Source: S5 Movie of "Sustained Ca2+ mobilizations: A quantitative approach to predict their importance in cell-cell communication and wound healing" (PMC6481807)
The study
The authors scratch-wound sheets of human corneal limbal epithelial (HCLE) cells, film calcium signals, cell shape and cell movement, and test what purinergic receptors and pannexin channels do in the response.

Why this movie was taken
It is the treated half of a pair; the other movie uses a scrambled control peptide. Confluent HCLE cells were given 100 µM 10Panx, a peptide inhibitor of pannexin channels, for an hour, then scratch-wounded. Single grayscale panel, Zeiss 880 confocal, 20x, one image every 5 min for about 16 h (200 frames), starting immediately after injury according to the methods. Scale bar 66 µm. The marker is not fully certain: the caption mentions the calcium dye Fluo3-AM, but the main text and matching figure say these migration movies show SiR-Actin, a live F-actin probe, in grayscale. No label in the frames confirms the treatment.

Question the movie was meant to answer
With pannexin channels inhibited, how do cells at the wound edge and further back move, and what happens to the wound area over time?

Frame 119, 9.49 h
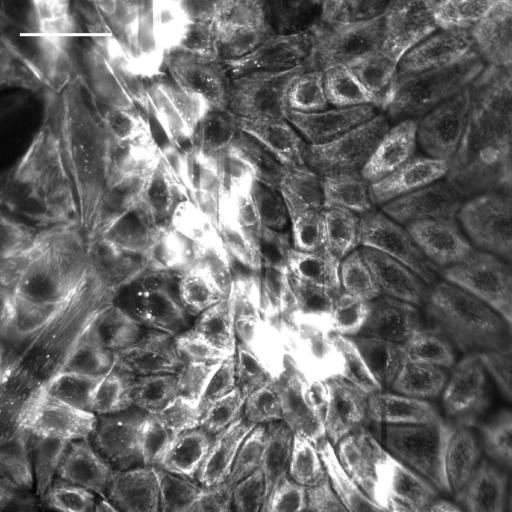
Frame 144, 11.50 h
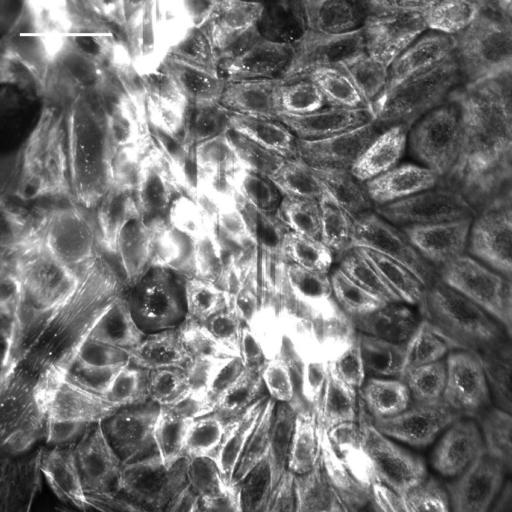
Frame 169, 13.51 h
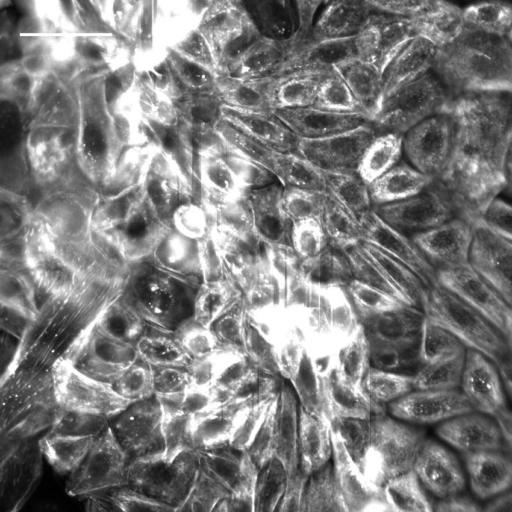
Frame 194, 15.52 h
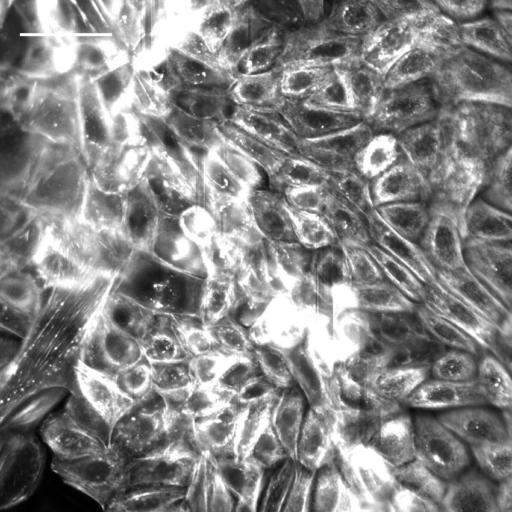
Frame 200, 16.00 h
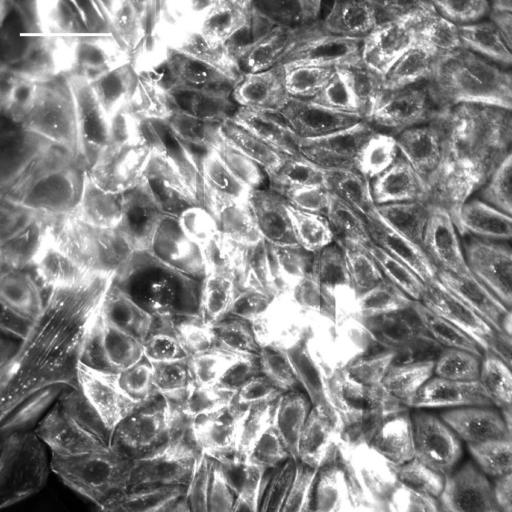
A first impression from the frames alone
One cell rounds up with a bright cortex for a few hours, then re-spreads with no visible division. Seen: an irregular cell becomes ovoid with a strong F-actin rim (about 12.3-12.8 h), is almost spherical at about 14.2-14.6 h, then flattens into a teardrop by 15.5-16 h. No two daughters are apparent. The notes do not describe this cell. Established: mitotic rounding builds cortical actin but normally ends in two daughters. Inference: this could be failed mitosis or slippage, a reversed extrusion in a crowded region, or a passing contractile state. Reversible extrusion at a healed seam would be notable. SiR-Actin stabilises filaments and could impair cytokinesis.

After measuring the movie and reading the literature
Cell rounds, then turns teardrop; cause unknown
After a scratch closes, one corneal cell becomes rounder and brighter for a few hours and then teardrop-shaped with no division seen; two of seven other cells examined by eye, one of them in the control movie, did much the same, and the film cannot say why.

Two tests went against an explanation, so they come first. I had thought that crowding squeezed this cell. Motion of its neighbours does not converge while it rounds; from frame 160 to 192 it is, if anything, more divergent than at most other places, although the same measurement recovers a synthetic 2% shrink. And a centre-to-ring score meant to prove that the nucleus stays intact is no better than at random places after frame 160. The cause is therefore untested and the intact nucleus rests on what the eye sees.

What is seen is one cell, just right of the former seam, followed in all 64 frames from 137 to 200. It goes from an irregular oval to nearly circular: aspect ratio is at or below 1.16 in 15 of 17 frames from 176 to 192, then above 1.20 in 7 of the last 8 frames as it becomes a teardrop. Its footprint shrinks from about 1096 to 900 px² and is only about 941 px² at the end, so it reshapes rather than truly re-spreads. The bright rim is a broad band, not clearly a cortex. It rises about 14% relative to neighbours, with saturation, and has partly fallen back when the cell is roundest. Focus, drift and duplicated frames do not explain the change of outline.

No furrow or second daughter appears in this plane, and a darker centre remains visible. Failed mitosis is disfavoured but not excluded: I found no clear normal division for comparison, even after searching two more regions.

Seven other cells were inspected, chosen by eye. Two complete a round-then-broaden sequence: one in S5 at frames 34-66 and one of three in the scrambled control S6 at frames 150-184. The other five do not, or cannot be judged. Contours on comparison cells are noisy and one failed. So the change does not require the inhibitor, but no comparison of rates is possible, and a dye effect is untested.

The source paper does not show this event in Figs 4, 7 or 8 or in the text passages searched. Reversible rounding with reintegration is known in mutant zebrafish skin (PMC8496789), and non-mitotic rounding in detaching HeLa cells (PMC10165398). What remains is a small new setting for a known kind of behaviour. Reversible extrusion is possible but unshown; z-stacks and a nuclear label would decide.

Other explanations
1. Failed mitosis or slippage, about 12% (raised). For: roundness, bright rim, no daughters; hole contrast falls to the random-place level while it is round. Against: a central darker region is still visible by eye and no two clear nuclei follow. No unambiguous normal division was found as a positive control, including two further regions searched.
2. Reversed or aborted extrusion, about 10%. For: smaller footprint, centre filling in. Against: no neighbour closing ring or loss from the plane seen, and neighbours do not converge. Height untested.
3. Focus, section change, probe accumulation or saturation as the whole cause, about 13%. For: field median rises 90 to about 116, saturation, centre fills in. Against: flat focus index and the outline itself changes. Probably contributes to brightness.
4. Cause within any of these: 10Panx-specific effect not required, since 1 of 3 control cells also does it, but a rate effect is untested. A dye effect is untested; per Fig 8 both movies carry SiR-Actin.

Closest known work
Nearest opened: PMC8496789 (passages): zebrafish myoVb-mutant skin cells round transiently and are reintegrated, not extruded. Same: reversible rounding within an epithelium. Differs: mutant, in vivo, with out-of-plane evidence. PMC10165398 (passages): interphase HeLa cells round by actomyosin after partial de-adhesion and can respread on transfer. Same: non-mitotic rounding. Differs: isolated cells, enzyme-triggered, minutes. What is left as new: only the setting (cultured human corneal sheet after closure) and the hours-long course, in 1 target plus 2 of 7 others.
Abstract only, not opened: PMC11378474 (crowding and live extrusion), PMC12571905 (crowded cells selected for extrusion), PMC8328307 (jasplakinolide and cytokinesis).

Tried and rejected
Crowding or compression as cause: tested and not supported. Centre/ring hole score as proof of an intact nucleus: no better than random places after frame 160. Hole shape: aspect 1.38-1.83 with no consistent trend as the cell rounds. Two cells mistaken for one: rejected. Splices, duplicates, drift, focus: rejected. Positive control for division: none found.
The seven other cells: S5 early (frames 34-66), full; S5 at 76-114, changes shape repeatedly with aspect 1.16-1.85, not a clean sequence; S5 upper-right ovoid, brightens without recovery; S5 left of seam, saturated, unusable; S6 (391,191), full; S6 (245,300), rounds, no recovery before the end; S6 near (430,145), rounds, elongates and rounds again, not counted.

